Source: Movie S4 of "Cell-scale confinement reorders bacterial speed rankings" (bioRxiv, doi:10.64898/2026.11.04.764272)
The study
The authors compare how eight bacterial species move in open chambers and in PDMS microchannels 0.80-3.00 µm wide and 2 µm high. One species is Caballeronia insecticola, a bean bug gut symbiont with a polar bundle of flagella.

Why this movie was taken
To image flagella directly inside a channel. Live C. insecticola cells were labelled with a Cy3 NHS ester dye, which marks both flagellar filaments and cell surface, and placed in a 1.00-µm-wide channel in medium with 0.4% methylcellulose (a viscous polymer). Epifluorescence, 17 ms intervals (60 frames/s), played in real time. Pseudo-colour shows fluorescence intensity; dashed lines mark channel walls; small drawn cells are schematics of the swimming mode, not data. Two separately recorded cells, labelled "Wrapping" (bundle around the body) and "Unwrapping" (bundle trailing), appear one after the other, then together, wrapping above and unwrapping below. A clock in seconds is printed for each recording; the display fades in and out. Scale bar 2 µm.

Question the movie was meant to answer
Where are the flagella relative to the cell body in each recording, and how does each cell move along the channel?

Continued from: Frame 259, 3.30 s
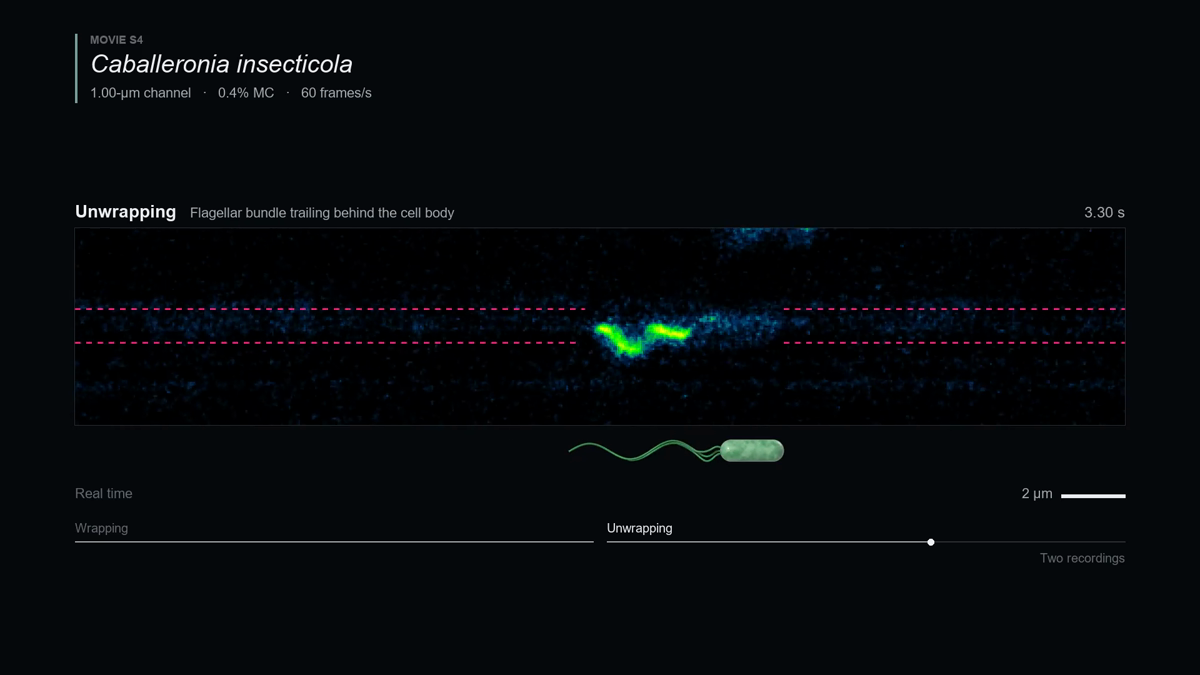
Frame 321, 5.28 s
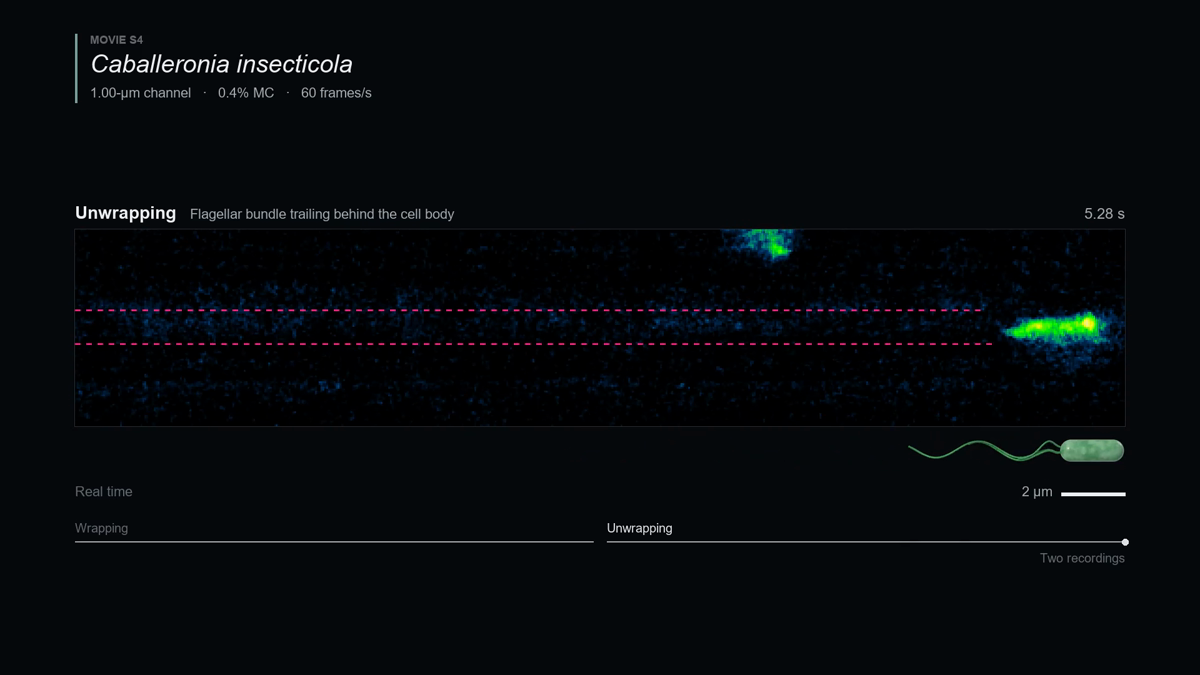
The unwrapped cell keeps driving itself forward until its recording ends, advancing about 12–13 µm in 1.98 s, or roughly 6 µm/s, with its fastest travel, mostly 7–9 µm/s, around 3.7–4.3 s and a short drop to about 3 µm/s near 4.4 s. Over 5.28 s it covers about 30 µm, against 5 µm for the wrapped cell, without visible stop or reversal. A labelled object beside the channel, probably another cell, brightens but stays roughly in place, giving no sign of a field-wide drift that would explain this travel.

The Cy3-marked bundle stays behind the dim body through 5.00 s, but it swings widely: toward one wall around 3.3–3.5 s, with the body tilted the other way, then well beyond the opposite wall line at 3.84–3.92 s. The cell stays fast through the second swing. The bundle appears as a broad patch at 3.72 and 5.00 s, but at 4.17 s as a thin stem leading back to a segment lying across the channel. A rotating helix partly crossing the focal plane could give these views; brief splaying of filaments is another possibility.

By 5.28 s the leading part of the body has left the field. The dim signal beside the bundle's front could be the rear of a tilted body or out-of-focus flagella, so the cell's final arrangement is less certain, and the comparison still rests on one cell per mode.

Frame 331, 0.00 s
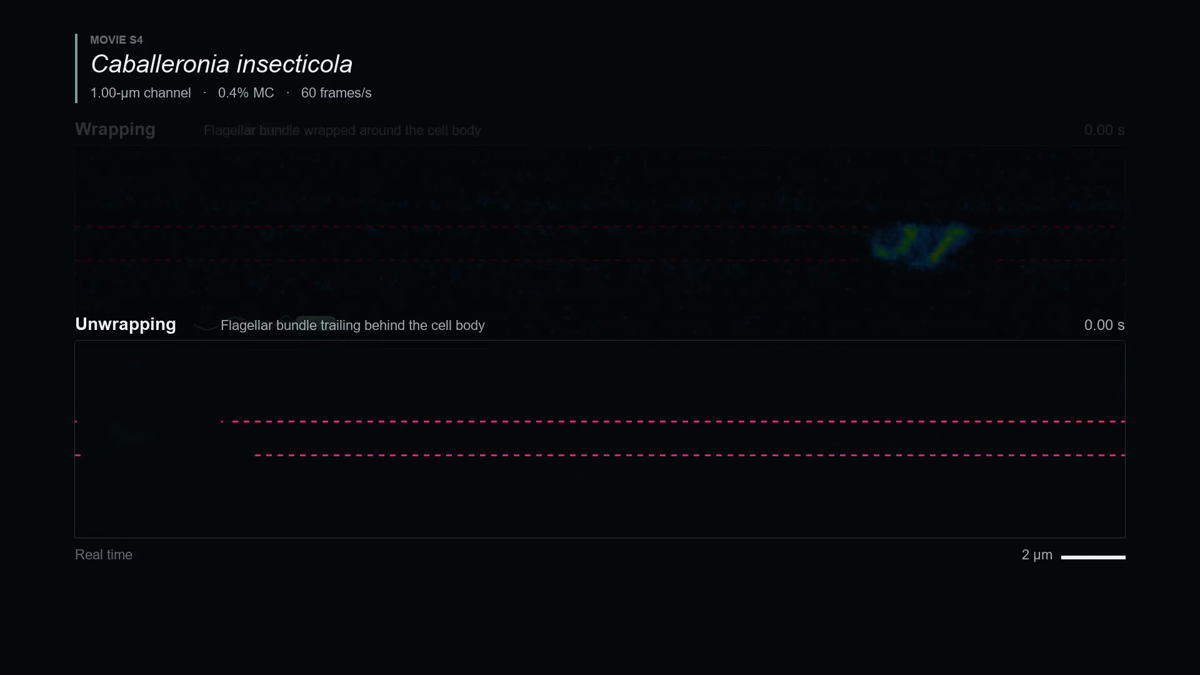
Neither cell does anything new here: the unwrapped cell held its 5.28 s position as its display faded, so its disappearance is not swimming away, stopping or refolding its flagella. The clock's return to 0.00 s begins a paired replay of the same two recordings. The wrapped cell reappears at its starting place with the same hooked band near its leading pole and a second oblique turn behind it, so it is neither a third cell nor the unwrapped cell rewrapping.

The replay will therefore show the roughly fivefold to sixfold speed difference side by side, but adds no independent evidence for it. The order is not what fluid modelling of this species predicts for a tight tube, where body–wall friction slows a cell pushed from behind while a wrapped bundle drives the fluid in the gap like a corkscrew and keeps its speed (PMC12820085). One guess is that this channel leaves more fluid around the body than that model does; another is that the wrapped cell simply had slower motors. Testing that would need turn rates in both modes and more cells.

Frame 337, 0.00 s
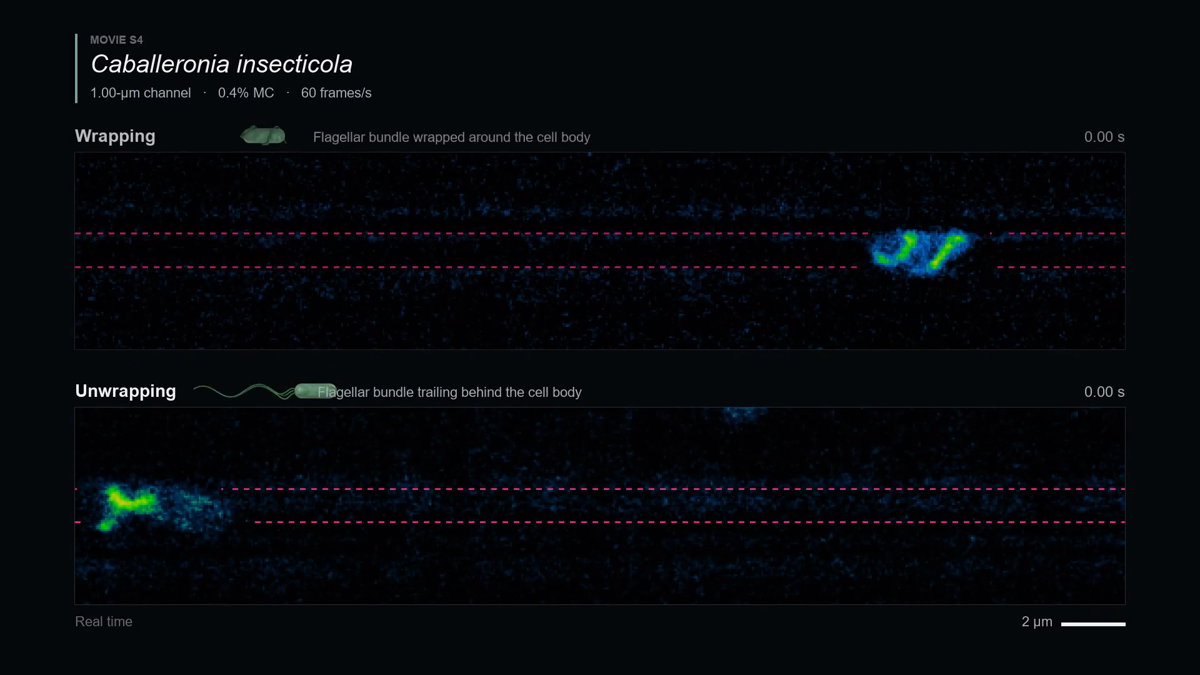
Neither cell has moved: both clocks still read 0.00 s, and the body and bundle of each keep their shape and place along the channel while the display brightens, so this says nothing about motor activity.

The pairing does contrast where the propeller sits. In the wrapped cell, Cy3-marked turns cross the body within its roughly 3-µm length. In the unwrapped cell, a bent bundle of about 2 µm lies behind a dimmer body, making the whole more than 4 µm long. The wrapped body also looks brighter between its turns, perhaps because out-of-focus filaments on its far side add signal, although dye uptake or display scaling could differ.

Earlier notes overstated the confinement: the channel is 2 µm high, so fluid is squeezed thin at the side walls but probably has more room above or below the body. Any extra drag on a wrapped bundle may therefore arise mainly at the sides and against the body itself.

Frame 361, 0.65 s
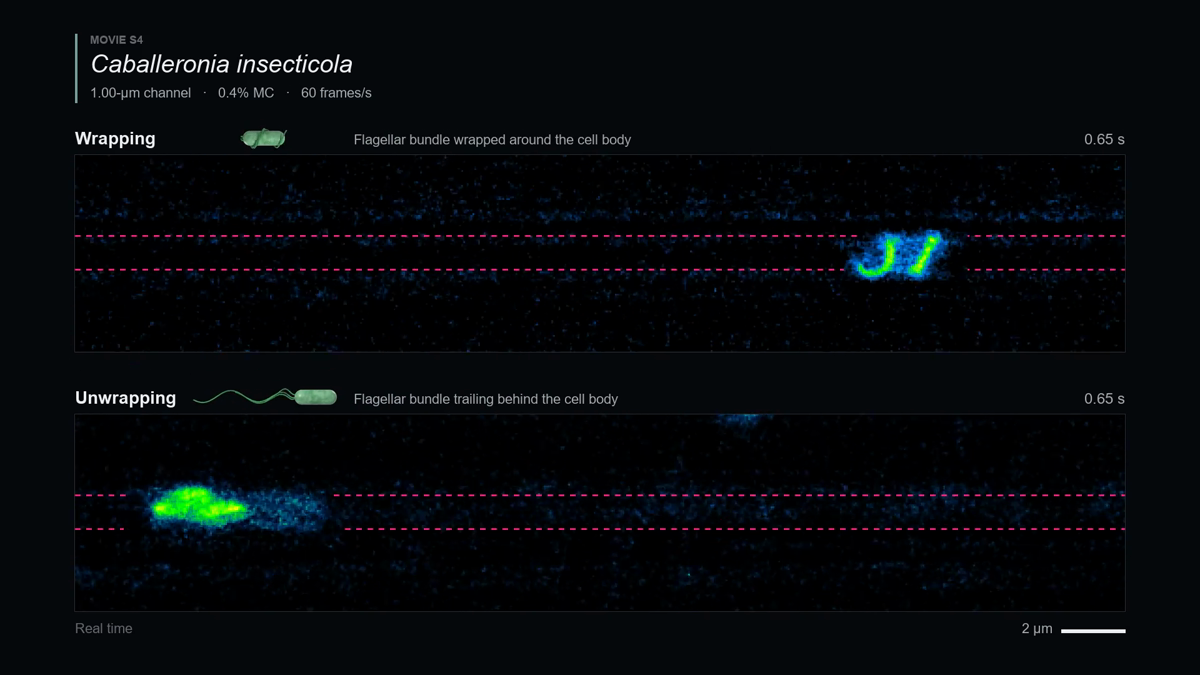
Both cells now swim, in opposite directions. In 0.65 s the wrapped cell moves about 0.6 µm and the unwrapped cell about 3 µm, roughly 1 against 4.6 µm/s. The wrapped cell's bands pass from two turns to one and back within about 0.6 s, as one rotation of its coil would show; its leading end leans a few tenths of a micrometre toward one wall in the one-turn stage and then returns.

The unwrapped cell bends much more, where bundle meets body. At 0.15 s its bundle slants steeply from one wall to the other; by 0.32 s it lies along one wall, joined by a thin stem to a body tilted toward the opposite wall; by 0.65 s both are in line again. The junction is probably flexible, perhaps through the flagellar hooks, so off-axis thrust turns the body. The cell gains only about 0.7–1 µm in the first 0.3 s, while the bundle swings across, and reaches 5–6 µm/s by 0.4 s, perhaps because misaligned thrust is wasted.

The bundle also reaches beyond the drawn wall, even when sharply focused. Either the dashed lines do not mark the exact limits or filaments slip into a thin gap beside the channel, as has been suspected in similar devices (PMC12820085), so inferences about wall contact need caution.

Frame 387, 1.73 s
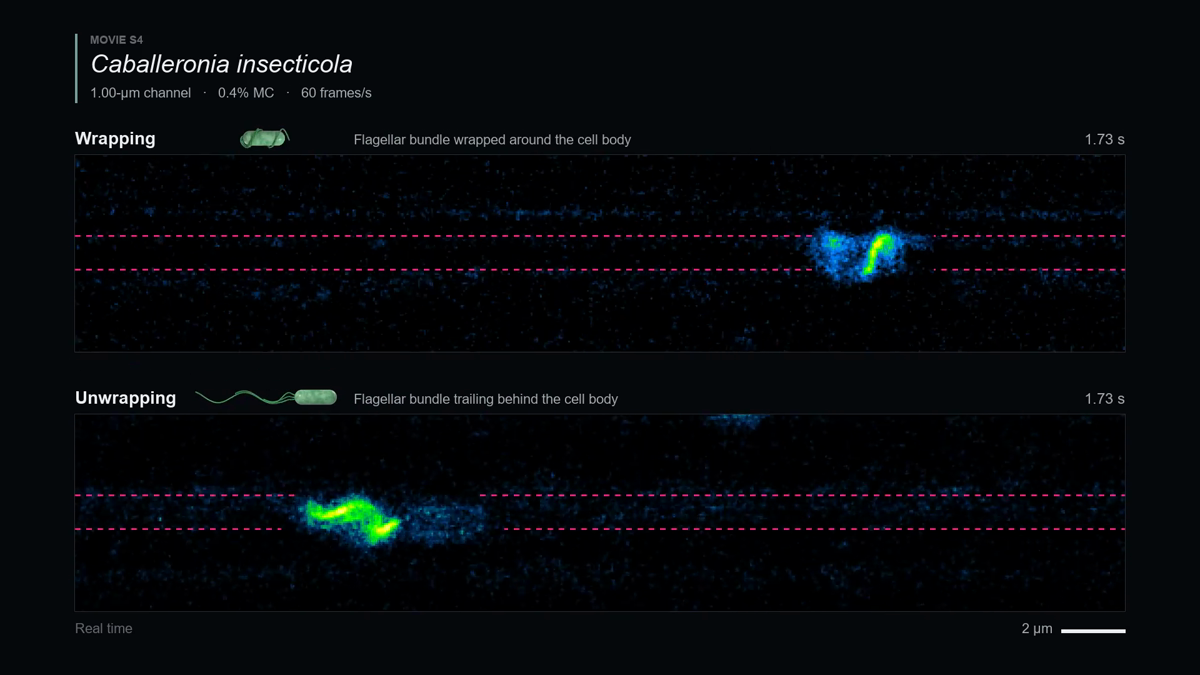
The unwrapped cell pushes itself forward about 5 µm in 1.08 s, at a markedly uneven pace, while the wrapped cell creeps about 1 µm the other way at close to 1 µm/s.

The unwrapped cell moves at 5–7 µm/s until about 1.0 s, drops to roughly 1–3 µm/s between 1.1 and 1.45 s, then recovers. It stays fast around 0.8–1.0 s, when body and bundle are offset toward opposite sides, and slows when they are better aligned, so my earlier idea that misaligned thrust causes the slowing is weakened. At 1.18 and 1.35 s the Cy3-marked bundle is a sharp wave with turns a little over 2 µm apart. Between about 1.13 and 1.22 s its crest glides smoothly rearward by some 0.7 µm, roughly four turns a second, while the body barely advances. The motors are thus probably turning slowly and slipping in this phase, which would also reduce blur within each exposure, although better focus could sharpen the bundle too.

The wrapped cell's coil keeps sending turns rearward, a new one about every 0.6 s.

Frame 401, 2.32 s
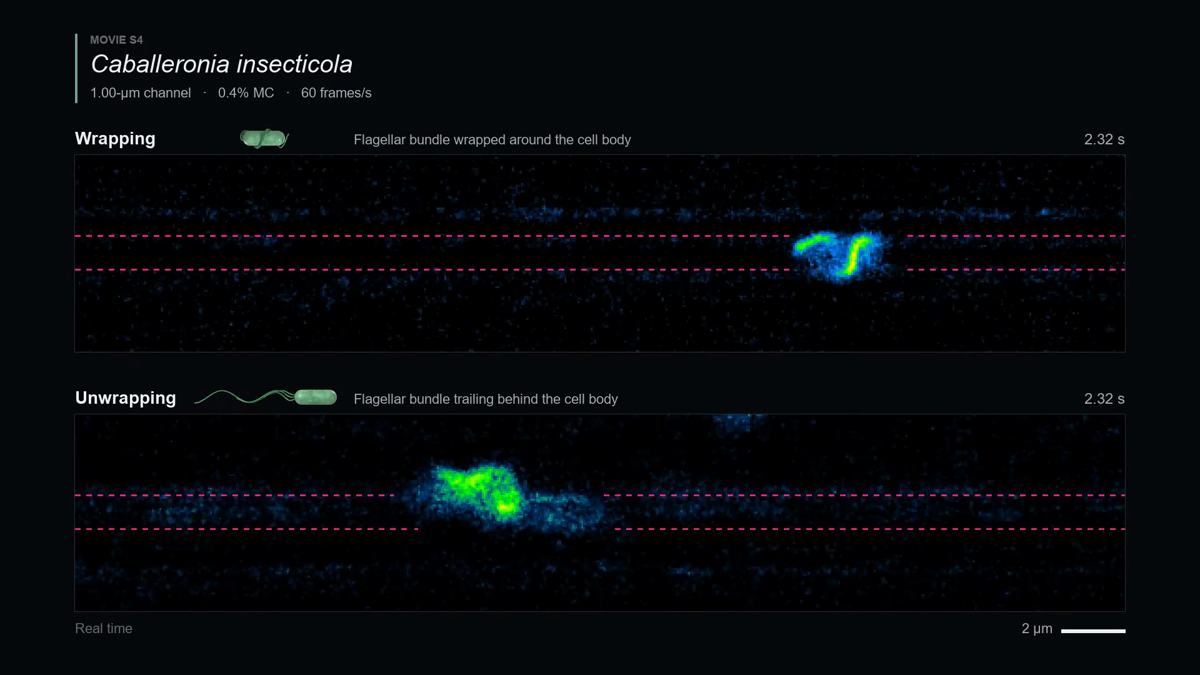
The unwrapped cell drives itself forward about 3.7 µm in 0.59 s, at roughly 5 µm/s until 1.93 s and 6–7 µm/s afterwards. Its Cy3-marked bundle is sharp at 1.82 s, during the slower stretch, and broader from 2.02 s. This modestly supports faster rotation blurring the bundle when the cell speeds up, although changing focus remains possible. At 2.32 s the bundle lies toward one wall, with its front end curving back to a body nearer the other, again suggesting a flexible junction.

The wrapped cell has its fastest stretch, advancing nearly 1 µm the opposite way at about 1.6 µm/s. From 1.82 to 2.32 s its rear turn fades, its main turn stays within about 0.2 µm of one place in the channel as the body advances past it, and an arc appears near the leading pole. The coil wave thus moves rearward along the body almost exactly as fast as the body moves forward. For this rotation the cell threads forward like a screw with little slip, unlike the half-slipping rotations earlier. Why grip should improve is not shown; closer contact with a wall or a locally stiffer polymer solution are guesses.

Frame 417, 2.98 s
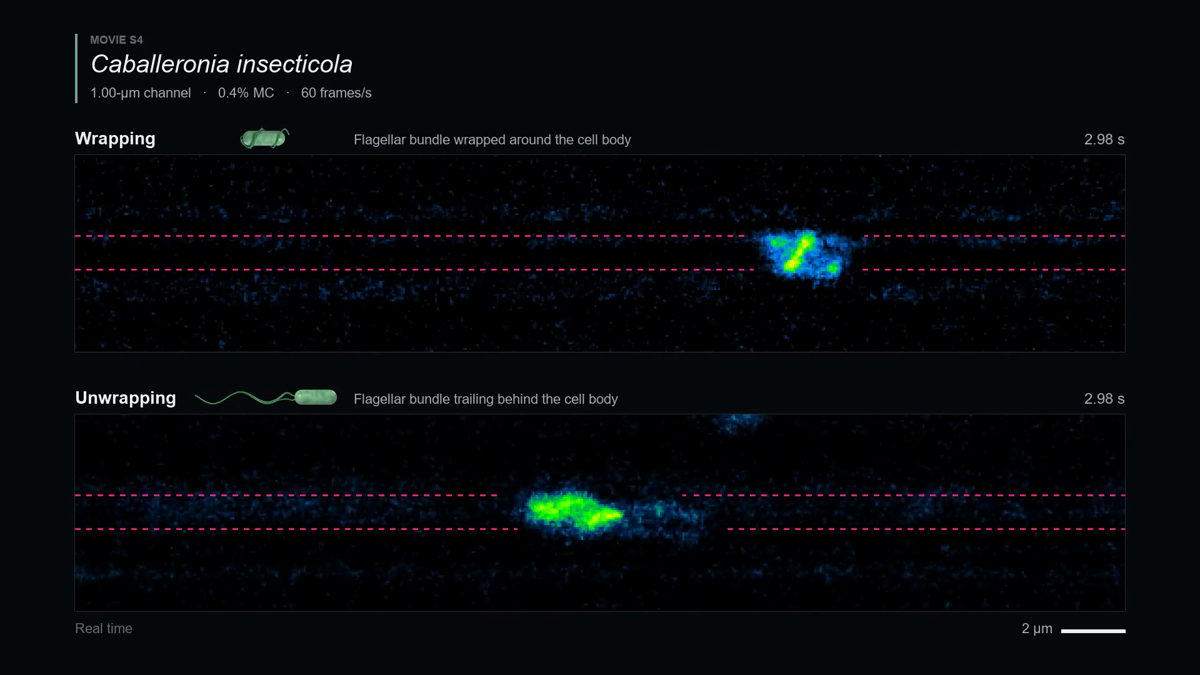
The wrapped cell's coil now turns faster but slips again. A Cy3-marked turn at the leading pole becomes the front of two turns by about 2.4 s, and the next one follows by 2.7 s, so one rotation takes only about a third of a second, roughly three per second. The cell advances about 0.9 µm in 0.66 s, or some 0.5 µm for that rotation, against turns about 1.2 µm apart. The previous rotation gained about twice as much, so slip varies from turn to turn, and faster turning does not by itself bring faster travel.

The unwrapped cell pushes forward about 3.2 µm, slowing to roughly 1–3 µm/s around 2.52–2.65 s, then reaching 6–7 µm/s. From 2.52 to 2.68 s its trailing bundle is a sharp wave that keeps almost the same shape from exposure to exposure; its crest and trough stay within about 0.2 µm in the channel while the body advances 0.3 µm. The bundle has thus nearly stopped turning, or is threading forward with little slip at well under two turns a second. It broadens first beside the body at 2.77 s, then throughout as speed rises. This fits slow rotation setting the slow pace, though a better focus also helps to sharpen the wave.

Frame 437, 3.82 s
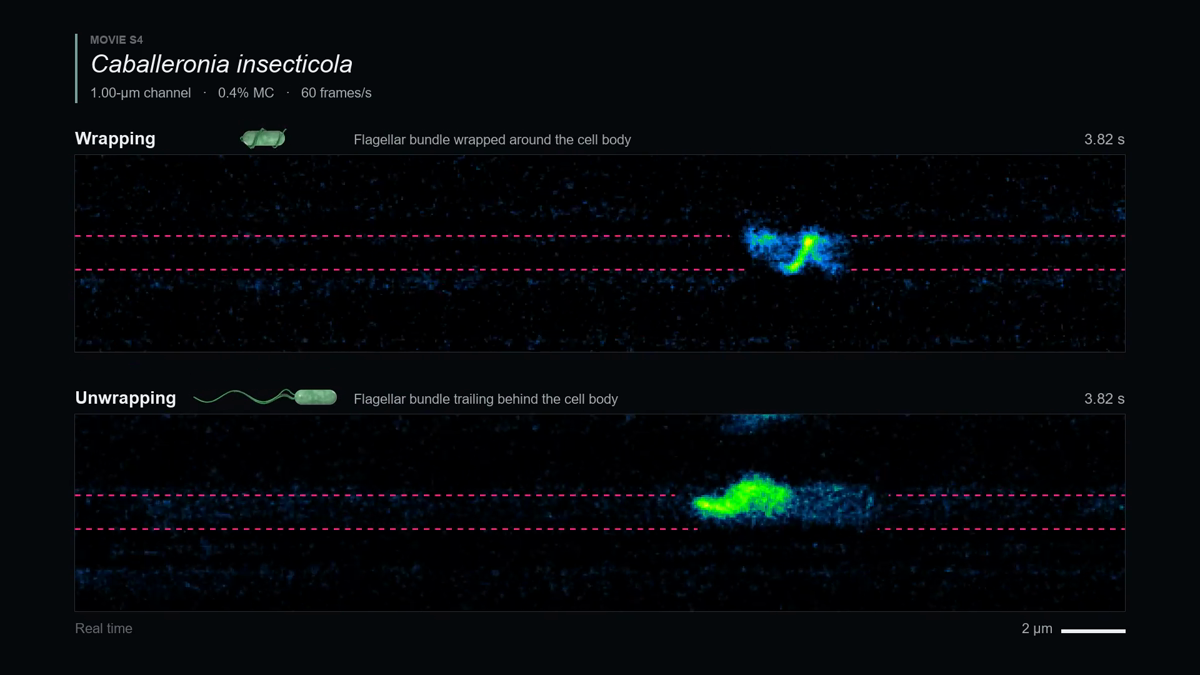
The wrapped cell slows as its coil turns more slowly. It gains only about 0.5 µm in 0.84 s, around half its usual pace. An arc near the leading pole at 3.27 s becomes a second Cy3-marked turn by 3.40 s, then replaces the main turn by 3.68 s. Similar views recur about 0.7 s apart, against a third of a second for the fastest rotation earlier, with 0.4–0.6 µm gained per turn. Slower motors, or a higher load on them, would explain both changes.

The unwrapped cell pushes about 5.5 µm the other way, near 6–7 µm/s, dipping to about 4–5 µm/s around 3.3–3.4 s as its body tilts away from the bundle. The bundle is already fairly sharp at 3.10–3.27 s, while the cell moves at 6–7 µm/s, weakening my link between sharpness and slow rotation. At 3.52 s only two thin, similarly tilted segments remain visible, probably successive turns of the helix crossing the focal plane, so focus explains at least part of the changing appearance.

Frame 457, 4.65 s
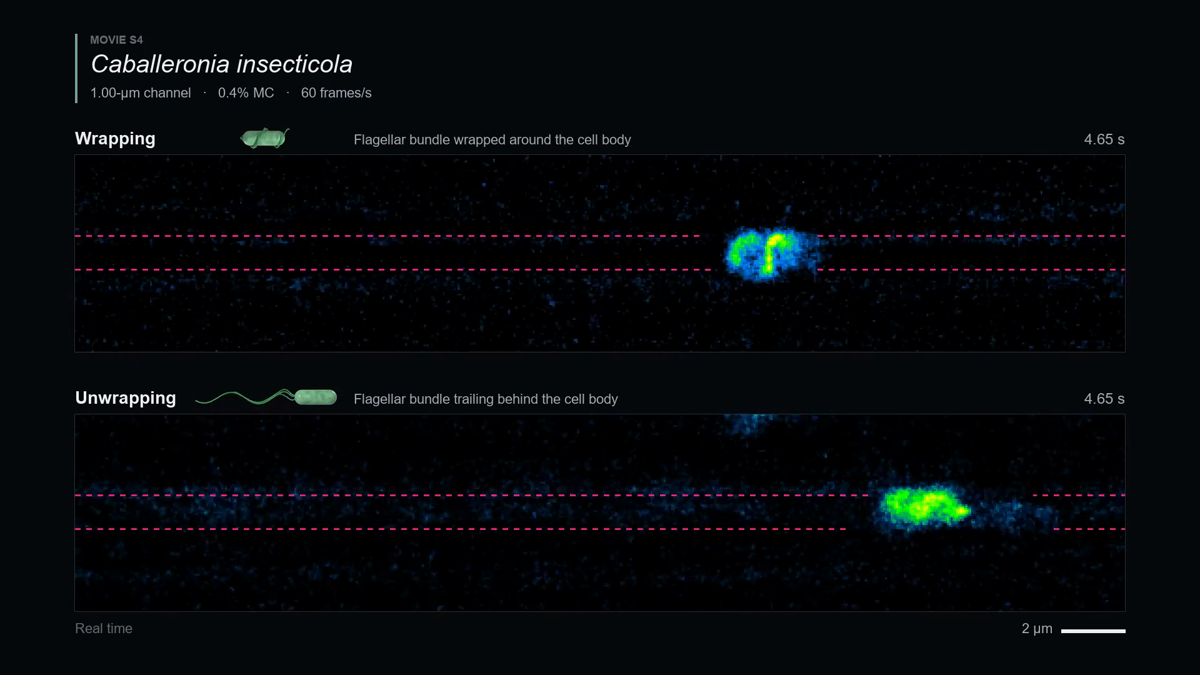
The wrapped cell recovers most of its pace, advancing about 0.7 µm in 0.83 s. Its Cy3-marked coil changes from one turn to two between 3.93 and 4.23 s, then returns to one by 4.52 s, and fresh turns arrive near 4.12 and 4.63 s. That is just under two rotations per second and roughly 0.5 µm gained per rotation. As in most earlier rotations, about half of the screw's travel is lost to slip.

The unwrapped cell pushes about 5.5 µm the other way. It moves mostly at 7–9 µm/s until 4.35 s, even as its bundle swings well past one wall line near 3.9 s, falls to roughly 3 µm/s around 4.4 s, then speeds up again. In the slow phase the bundle is again a sharp wave; its crest stays nearly in place for a few exposures but then jumps by half a micrometre or more from one exposure to the next, so slow threading is less clear than around 2.6 s. It broadens by 4.65 s. This partly restores the link between slow swimming and a sharp, slowly turning bundle, although a sharp arc during fast swimming at 3.93 s shows focus also matters. The marked slow phases lie 1–2 s apart, perhaps because slow body roll or changing wall contact now and then raises the load.

